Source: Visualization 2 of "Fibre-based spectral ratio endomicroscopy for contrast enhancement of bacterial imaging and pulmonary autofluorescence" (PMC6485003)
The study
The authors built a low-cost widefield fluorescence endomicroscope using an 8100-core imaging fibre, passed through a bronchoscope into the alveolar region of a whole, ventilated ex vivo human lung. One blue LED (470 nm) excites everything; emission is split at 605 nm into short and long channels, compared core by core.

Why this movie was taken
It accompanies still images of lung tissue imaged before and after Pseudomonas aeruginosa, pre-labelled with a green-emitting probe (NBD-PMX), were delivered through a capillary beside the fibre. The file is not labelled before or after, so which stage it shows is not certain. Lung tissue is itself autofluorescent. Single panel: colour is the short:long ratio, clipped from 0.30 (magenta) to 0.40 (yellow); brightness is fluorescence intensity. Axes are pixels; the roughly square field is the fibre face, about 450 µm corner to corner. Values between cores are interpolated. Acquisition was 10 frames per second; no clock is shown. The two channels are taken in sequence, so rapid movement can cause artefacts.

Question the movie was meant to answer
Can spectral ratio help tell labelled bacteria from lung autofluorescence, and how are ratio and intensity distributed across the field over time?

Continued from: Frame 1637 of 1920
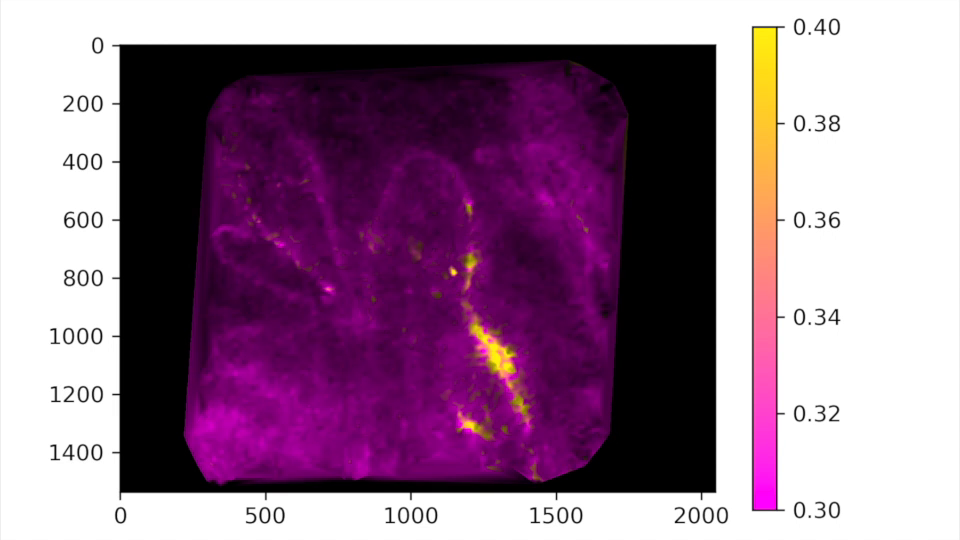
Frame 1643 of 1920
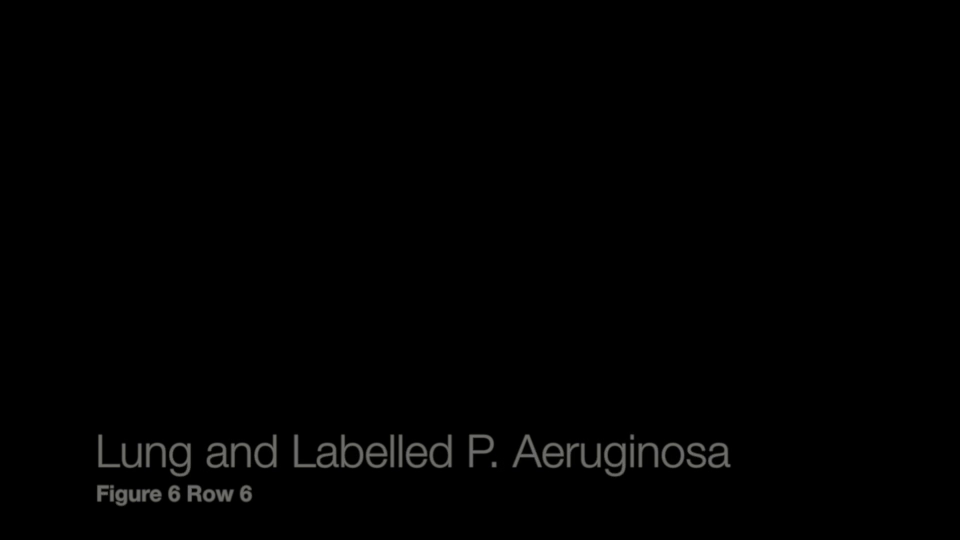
The lung and the labelled Pseudomonas are out of view again: the tissue sequence has been cut and a title, "Lung and Labelled P. Aeruginosa, Figure 6 Row 6", has taken its place. The loss of fluorescence is therefore an edit, not bleaching, probe loss or bacteria being cleared.

The cut leaves the main question about the last patch open. Its high-ratio streak and cluster followed slow creep, but no full breath tested whether they stay fixed to the wall, and even that would not separate adherent bacteria from matrix.

The title suggests another recording with bacteria present rather than an unlabelled control. Whether it comes from the same lung, site or time after delivery is not shown, so differences from the last patch cannot be read as bacteria spreading, multiplying or losing label. Bright high-ratio material lying beside low-ratio elastin-like strands again would make labelled Pseudomonas more plausible, though not proven.

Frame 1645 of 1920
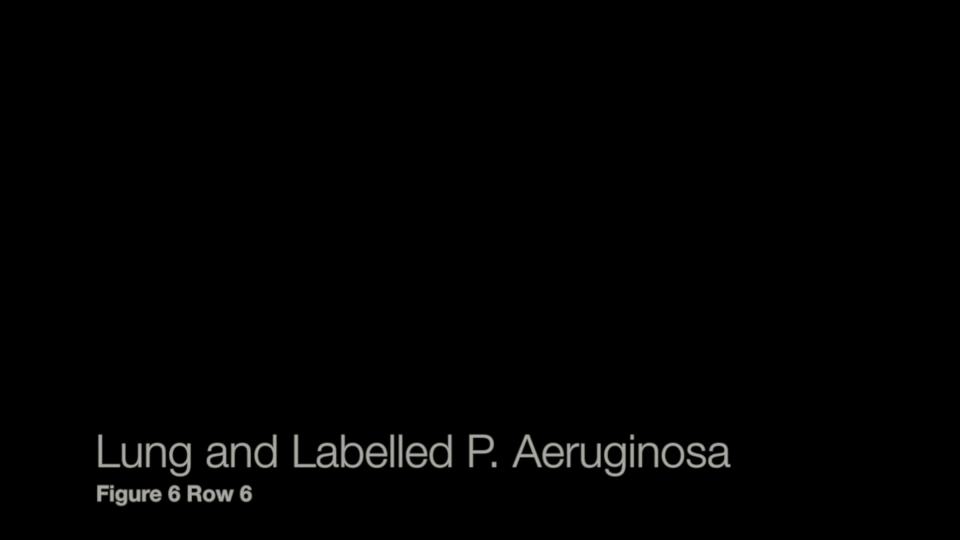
The lung and the labelled Pseudomonas stay out of view, because only the title is shown and its brightening is a fade-in rather than fluorescence. The tissue and bacteria therefore give no new evidence over this interval, and the high-ratio streak of the last patch remains unresolved between wall-bound bacteria, shed NBD-PMX and native matrix.

What the next recording could add is a breath. If high-ratio material keeps its place on a strand while the wall stretches and recoils, free suspension in the delivered fluid becomes unlikely, although attached bacteria and elastin or collagen would still behave alike. Material that slides past the strands instead would point to bacteria or label carried in fluid, since matrix cannot leave its wall.

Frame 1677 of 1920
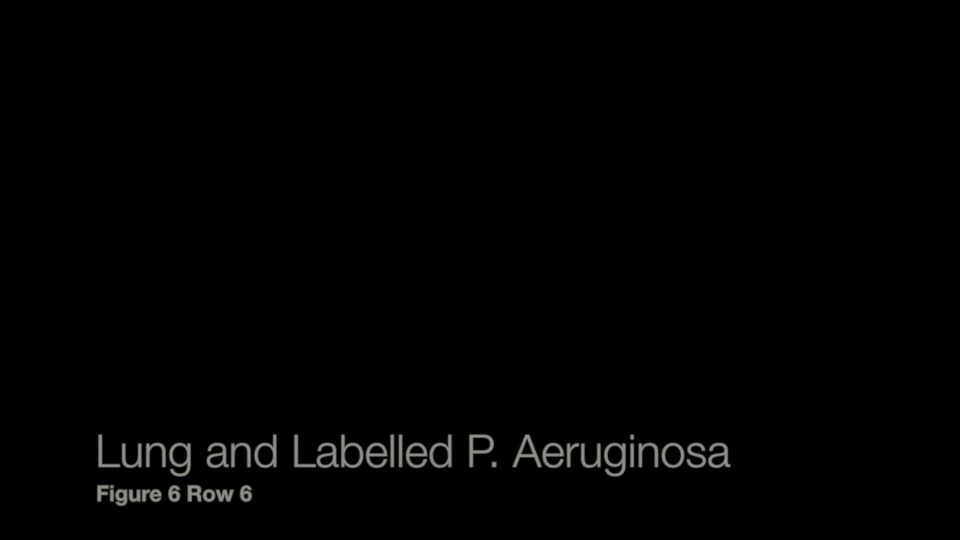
The lung and the labelled Pseudomonas remain out of view, because only the title is present and its brightening and dimming is an editing fade, not a change in fluorescence. The tissue and bacteria give no new evidence, and wall-bound bacteria, shed NBD-PMX and native matrix all remain possible sources of the last patch's high-ratio streak.

My previous note made sliding past the strands too decisive. Loose macrophages, mucus or tissue debris can also autofluoresce and drift in airspace fluid, and because widefield imaging collects light from several depths, two overlapping walls could slide past each other during a breath. Independent movement would therefore argue against matrix in that same strand, but would identify Pseudomonas only weakly unless the moving sources were also small, bright and high in ratio while the wall was still enough for the two exposures to match.

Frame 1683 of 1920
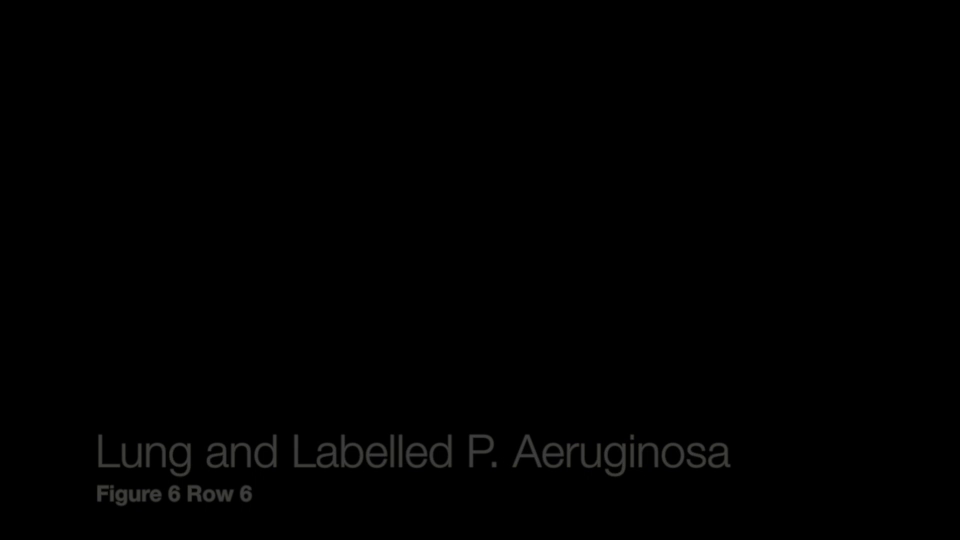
The lung and the labelled Pseudomonas are still out of view, because only the title is shown and it is fading out. The dimming is an editing transition, so it says nothing about NBD-PMX loss, bleaching or the condition of the tissue, and the origin of the last patch's high-ratio streak stays open.

When tissue returns, its first moments will need caution. The wall may already be partway through a breath, and the ratio can be trusted only once the tissue holds still across both exposures. Overlap is a further limit: a Pseudomonas lying on elastin or collagen would share its core with their autofluorescence, which would probably pull its ratio toward that of the wall. A low or intermediate ratio in a small source would therefore not exclude labelled bacteria, just as a high ratio does not prove them.

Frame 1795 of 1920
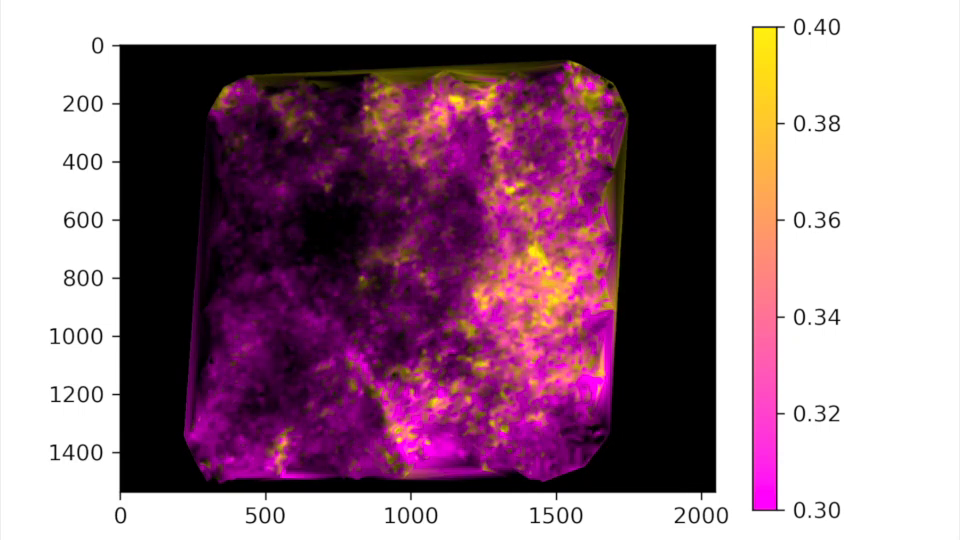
The lung wall, back in view with the bacteria said to be present, creeps across the fibre for about three and a half seconds and then nearly stops. A small bright source beside a dark hollow, probably airspace, travels about 30 µm; the hollow and the surrounding wall move some 30 to 45 µm in about the same direction. A high-ratio clump that enters later moves the same way, so this looks like relaxing tissue or a slow slip of the fibre.

The high-ratio tissue shrinks sharply, from about 30% of the view above 0.36 to about 8%. Part of it moves out of view, but a part followed with the tissue also falls steadily, from about 0.36 to 0.33, without becoming dimmer. NBD bleaching, loss or dilution of label, or a change in how the wall and its fluid film meet the tip could do this. The region in the first labelled recording kept its ratio for about seven seconds, so bleaching at a common rate is not the easiest explanation. Shared movement suggests adherent Pseudomonas, bound probe or matrix, though fluid moving with the wall could match.

Drift of less than a micrometre between exposures, well under a core spacing, should not misalign the channels much, so the persistent core-scale mottling needs another cause, such as noise, core bias or mixed sources. The travelling source excludes a fixed core artefact, but its ratio wavers, so it cannot be called a bacterium.

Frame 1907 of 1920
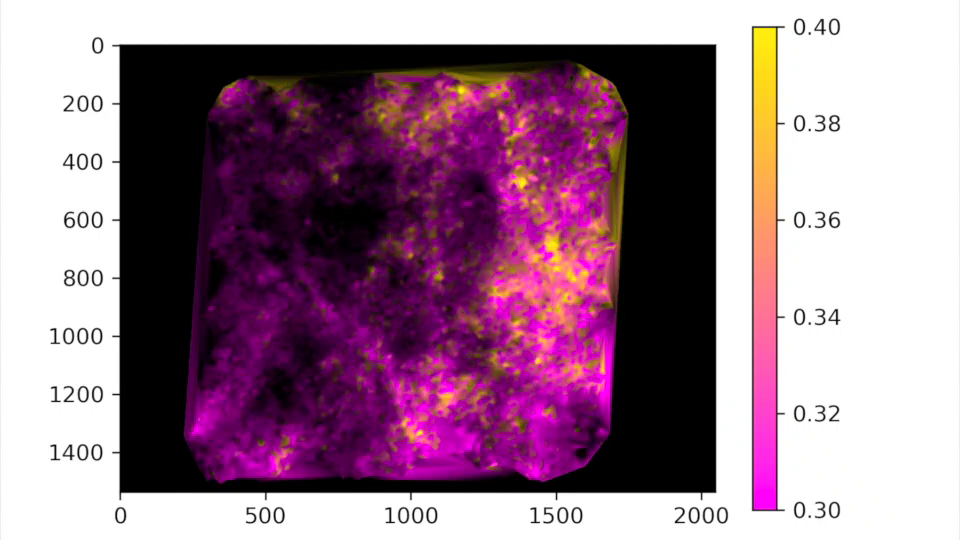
The lung wall rests almost still against the fibre for about two seconds, then creeps again, without an obvious breath, over nearly 4 s in all. The border of the broad high-ratio area and the dark hollow, probably airspace, move roughly 10 to 12 µm the same way as before. A pause followed by renewed creep fits small slips of the fibre or shifting tissue contact better than one smooth relaxation. High-ratio tissue near the edge shifts less, so the wall may be deforming or lie in overlapping layers.

The broad area keeps a high-ratio core, but its ratio goes on falling slowly, and it dims by a little under a tenth. The fall seen earlier was therefore not a passing fluctuation. NBD bleaching, label dilution or changed contact all remain possible, and adherent Pseudomonas, bound probe and matrix could each be what is left.

A small source in the dim wall, probably the one followed earlier, travels about 8 µm while its ratio goes from fairly high to low and back up. Reversible change argues against probe loss for this source; a bacterium or elastin fragment crossing cores would look alike. Ratio and intensity mark candidate sites here, but do not securely separate single bacteria from lung autofluorescence.

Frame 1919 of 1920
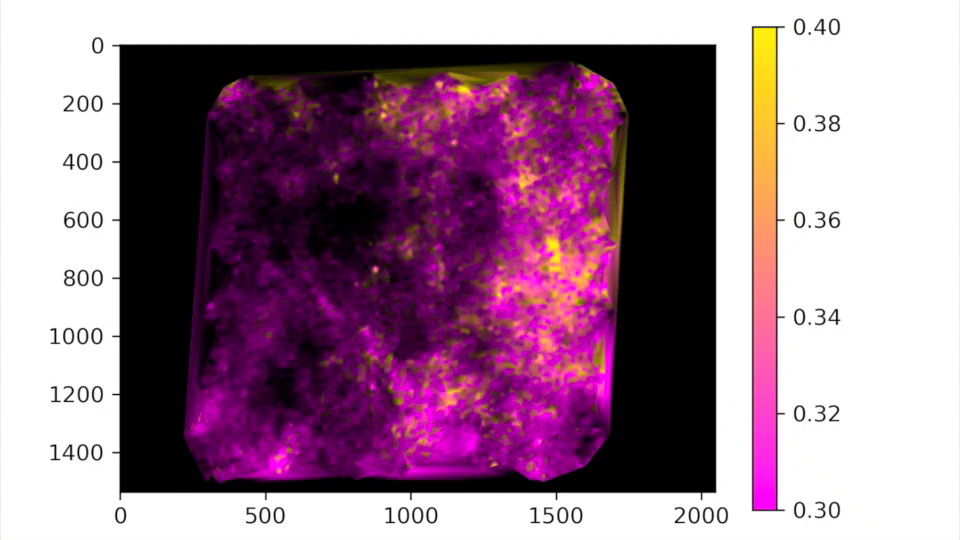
The lung wall rests against the fibre for the last 0.4 s, with no breath and little net movement. The broad high-ratio area and the dark hollow keep their places, while finer patches nearby wax and wane as before. This is too short for any further loss of ratio, or any spread of bacteria, to be judged.

One small source, about 5 µm across, brightens strongly in dim tissue within about a quarter of a second. It is not new: a source has been visible there since the wall slowed, travelling with it and swelling and fading in brightness. Its ratio settles near intermediate and it stays put. A labelled Pseudomonas, or a small group, riding on the wall and coming squarely under a core or into focus is plausible, but so is an elastin fragment or debris. Growth is far too slow to explain it. The very last frames show the same acquired image, so persistence there adds nothing.

The source stands out by intensity more than ratio, while the broad area has high ratio without resolving cells. In this recording neither measure alone separates bacteria from tissue autofluorescence.

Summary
Elastin and collagen make thin, elastic alveolar walls autofluoresce, while NBD-PMX should mark the Pseudomonas outer membrane with shorter-wavelength light. Each acquired image appears to fill three movie frames, so durations are frames divided by 30.

Titles place three baseline lung recordings first (before frame 980); they stayed low in ratio except during abrupt movement. Three recordings titled as lung with labelled Pseudomonas follow. In the first (1037–1259, about 7 s), a high-ratio region about 100 µm across left and returned with wall movements and kept its ratio. In the second, the wall slid at more than 100 µm per second (1345–1367), and exposure mismatch produced false ratio patches. A different patch then rested against the fibre, with a high-ratio streak and cluster on low-ratio strands. Both persisted through slow creep (1429–1637, about 7 s), while a lone point hopped between cores. In the third (1685–1919, about 8 s), the wall crept some 30 to 45 µm, paused and crept again, while its high-ratio area shrank from about 30% to 3% of the view. No resolved bacterium, growth or colonisation was visible.

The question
The movie answers partly. At rest, none of the three baseline recordings held a sizeable region above 0.36, and in the one also plotted on a finer scale nearly all tissue lay below about 0.21. At rest, the labelled recordings had about 16% (1037–1259), 1% (1441–1637) and 31% falling to 3% (1685–1917) of the view above 0.36. A high ratio while the wall is still therefore does point to label, most clearly at 1441–1637, where a bright streak stood out from strands that stayed low. It does not separate bacteria from shed probe, or resolve cells. Intensity alone fails, since low-ratio tissue can be bright, in keeping with earlier work on NBD-PMX-labelled bacteria in lung (PMC6363193).

Over time, large regions persisted, while rapid movement created false ratios even in unlabelled lung (613, 1319–1367), and one still image swung for no biological reason (1213). Small sources wavered even at rest. Sites before and after were not matched, so detection accuracy cannot be judged.

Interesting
First, high-ratio material lay mainly along one limb of an arching strand (1429–1637). Bacteria may gather in a fluid-filled crease, or shed probe may stain that limb. Confidence in the asymmetry is high, in label good, in intact bacteria moderate. Image the same site before and after delivery, using bacteria with a second, spectrally distinct label and second-harmonic imaging of collagen.

Second, a lone point faded, reappeared a core spacing away and changed ratio, its steps matching the wall's creep of about 5 µm (1505–1637). A source smaller than a core, carried across cores, explains this best; bacterial jiggling is possible. Confidence in reversibility is high, in bacterial motion low. Compare live bacteria, killed bacteria and fixed beads with simultaneous channels.

Third, the ratio fell steadily in the third recording, even in tissue followed as it moved (about 0.36 to 0.32, 1689–1917), but held in the first two. Bleaching, dilution of label or changing contact as the wall crept could cause this. Confidence in the fall is good, in cause low. Record fibre position and airway pressure, and repeat with ventilation paused and with interrupted illumination.

